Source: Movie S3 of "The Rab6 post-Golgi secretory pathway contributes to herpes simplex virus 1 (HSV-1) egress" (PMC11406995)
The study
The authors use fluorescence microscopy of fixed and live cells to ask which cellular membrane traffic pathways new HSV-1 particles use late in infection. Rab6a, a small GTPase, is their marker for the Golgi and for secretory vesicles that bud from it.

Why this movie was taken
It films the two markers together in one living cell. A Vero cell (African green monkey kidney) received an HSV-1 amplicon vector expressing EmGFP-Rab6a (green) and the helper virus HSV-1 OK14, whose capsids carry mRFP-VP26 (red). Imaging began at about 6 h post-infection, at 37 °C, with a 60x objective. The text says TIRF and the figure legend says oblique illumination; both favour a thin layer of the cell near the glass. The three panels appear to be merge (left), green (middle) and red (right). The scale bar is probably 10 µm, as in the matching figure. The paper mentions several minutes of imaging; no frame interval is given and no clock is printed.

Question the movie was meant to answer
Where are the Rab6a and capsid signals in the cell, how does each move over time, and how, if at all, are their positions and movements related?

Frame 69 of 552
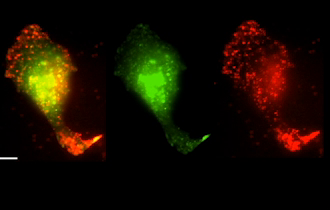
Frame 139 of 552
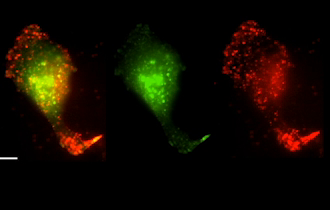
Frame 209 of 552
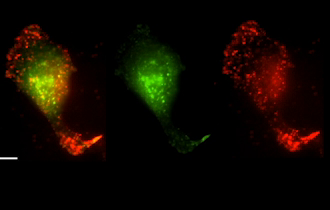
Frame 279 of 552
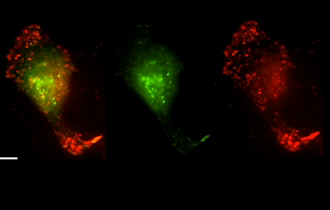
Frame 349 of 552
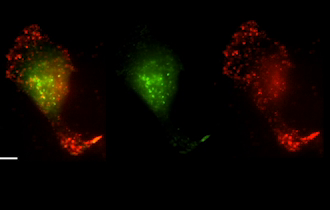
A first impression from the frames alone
A capsid and Rab6a membrane share creeping, fast running, reversal and pausing, so they behave as one cargo. Shown (from the notes' tracking): one VP26 punctum stays with Rab6a for about 22 µm over frames 48-200 through slow and fast phases. A second advances, reverses, jitters and resumes over frames 209-310 with both markers. Unlabelled capsids and empty Rab6a carriers in the same shaft argue against channel leakage. Established: Rab6a marks Golgi-derived secretory vesicles, and related pseudorabies virus uses Rab6a-marked vesicles. Inference: sharing the changes of speed and the reversal is stronger evidence of physical linkage than overlap. It also suggests that the loaded vesicle is under opposing motors or meets obstacles. A capsid bound to the outside of the membrane would look the same.

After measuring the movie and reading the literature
Herpes capsid and Rab6a membrane travel together
In one infected cell, two of three moving herpes virus capsids counted in a thin cell extension kept a Rab6a-marked membrane with them as they crept, ran or backed up, so each pair moves as one unit, which the source paper already shows with its own kymographs.

New HSV-1 particles must travel from the cell centre to the surface. The first reader proposed that two capsids in this cell's shaft shared changes of pace with a Rab6a-marked membrane and so moved as one cargo.

Two parts cannot be tested here: whether the capsid is inside the vesicle, and which motors or obstacles cause reversals.

The shared motion is real. A census linked on the capsid colour alone found three moving capsids in the shaft. Two carry green above every time-shifted control; the third only equals its highest control, at a time when green has dimmed. Capsid A creeps, then runs at up to 2.2 µm/s, covering 19.7 µm. Capsid B advances, falls back about 2 µm, jitters and resumes. Mirrored, straight-line and time-shifted paths carry much less green. A green tracker told only where to start and end stays within 1 µm of the capsid in at least 90% of frames.

Some measurements went the other way. Two simpler trackers lost the faint green signal to brighter neighbours. Velocity correlation beats all shifted-movie controls for A but not for B, so B rests on its path.

Leakage is excluded in this shaft: the green-to-red ratio differs several-fold between tracks, and a bright green carrier has no red. The small gap between colours does not grow with speed, as a fixed registration shift would behave.

In Movie S1 one capsid chosen by eye makes a sharp turn with green on both arms, although one earlier segment fell below a control.

The best explanation is one linked unit, most likely an enveloped virion in a secretory vesicle. The paper's exocytosis data favour this, but for other particles, and 17 of its 45 exocytosis events lacked a strong Rab6a signal. Rab6 vesicles are known to reverse, with evidence suggesting kinesin competes with a minus-end motor; that is not tested here.

The source paper already reports the finding. Its Fig 4 plots three such particles from this cell in both colours, with speed changes and small reversals visible; Particle 2 lies on this shaft and matches A in shape. The nearest outside paper shows pseudorabies capsids moving with Rab6a in neurons. What remains new is a controlled measurement and two shared reversals, one in each of two cells. The finding is genuine and correctly read as one cargo, but it is the movie's intended result, so interest is low.

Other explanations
1. Channel leakage. For: same position in both channels. Against: green/red ratio differs several-fold between A, B and C (0.16, 0.28, 0.02), and carrier D has no red. In S1 the ratio also varies between segments (about 0.3-0.8) and a green-only carrier has no red. Under 2%.
2. Two separate cargos on one microtubule bundle. For: the shaft is crowded, and B's velocity test does not beat every shifted control. Against: shared speed changes in A, shared reversal in B, red-blind tracking. About 5%.
3. Capsid attached outside the vesicle, or still being wrapped. For: it would look the same here. Against: only the paper's exocytosis data, not these particles. About 15%.
4. Membrane trailing the capsid. For: green peaks about 0.4 µm behind red. Against: the offset keeps its sign during the reversal and varies from 0.1 to 0.7 µm with no trend with speed, as a fixed registration shift would. Low.
5. Drift. Against: about 0.6 px over the movie, while the spots move 9-20 µm. Under 1%.

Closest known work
PMC11406995 (opened), the source paper: same finding, same cell, very probably the same particle A (Fig 4C). Left as new: only a controlled measurement and attention to the shared reversal.
PMC11023632 (opened, passages), nearest outside the source: PRV capsids co-transport with EmGFP-Rab6a in neuron cell bodies, with a kymograph, not detected in distal axons; different virus and cell.
PMC4256261 (opened, passages): Rab6a, Rab8a and Rab11a on PRV secretory vesicles, transport up to 2 µm/s and a terminal pause; different virus.
PMC7710357 (opened, passages): Rab6 vesicles reverse direction, with evidence suggesting that KIF5B but not KIF13B is in a tug-of-war with a minus-end motor; no virus.
PMC10883806 (opened, passages): HSV-1 capsid transport and exocytosis kymographs; no Rab6 in the passages.
PMC4345966 (abstract only): Rab6 needed for HSV-1 glycoprotein transport and envelopment.
PMC11134627 (opened, passages): Rab6 and PRV glycoproteins colocalise; no motion tracking in the passages.

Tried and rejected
A wide tracker jumped to brighter neighbouring green carriers and showed no velocity link; a simple local follower failed for the same reason. They are reported as failures. The corridor in a check was centred on smoothed red, so I added a green tracker given only end points, and a red-only census. A script crashed and was rerun. Rejected: trailing membrane from the 0.4 µm offset; track C as proof of a Rab6a-free capsid, since green had dimmed.

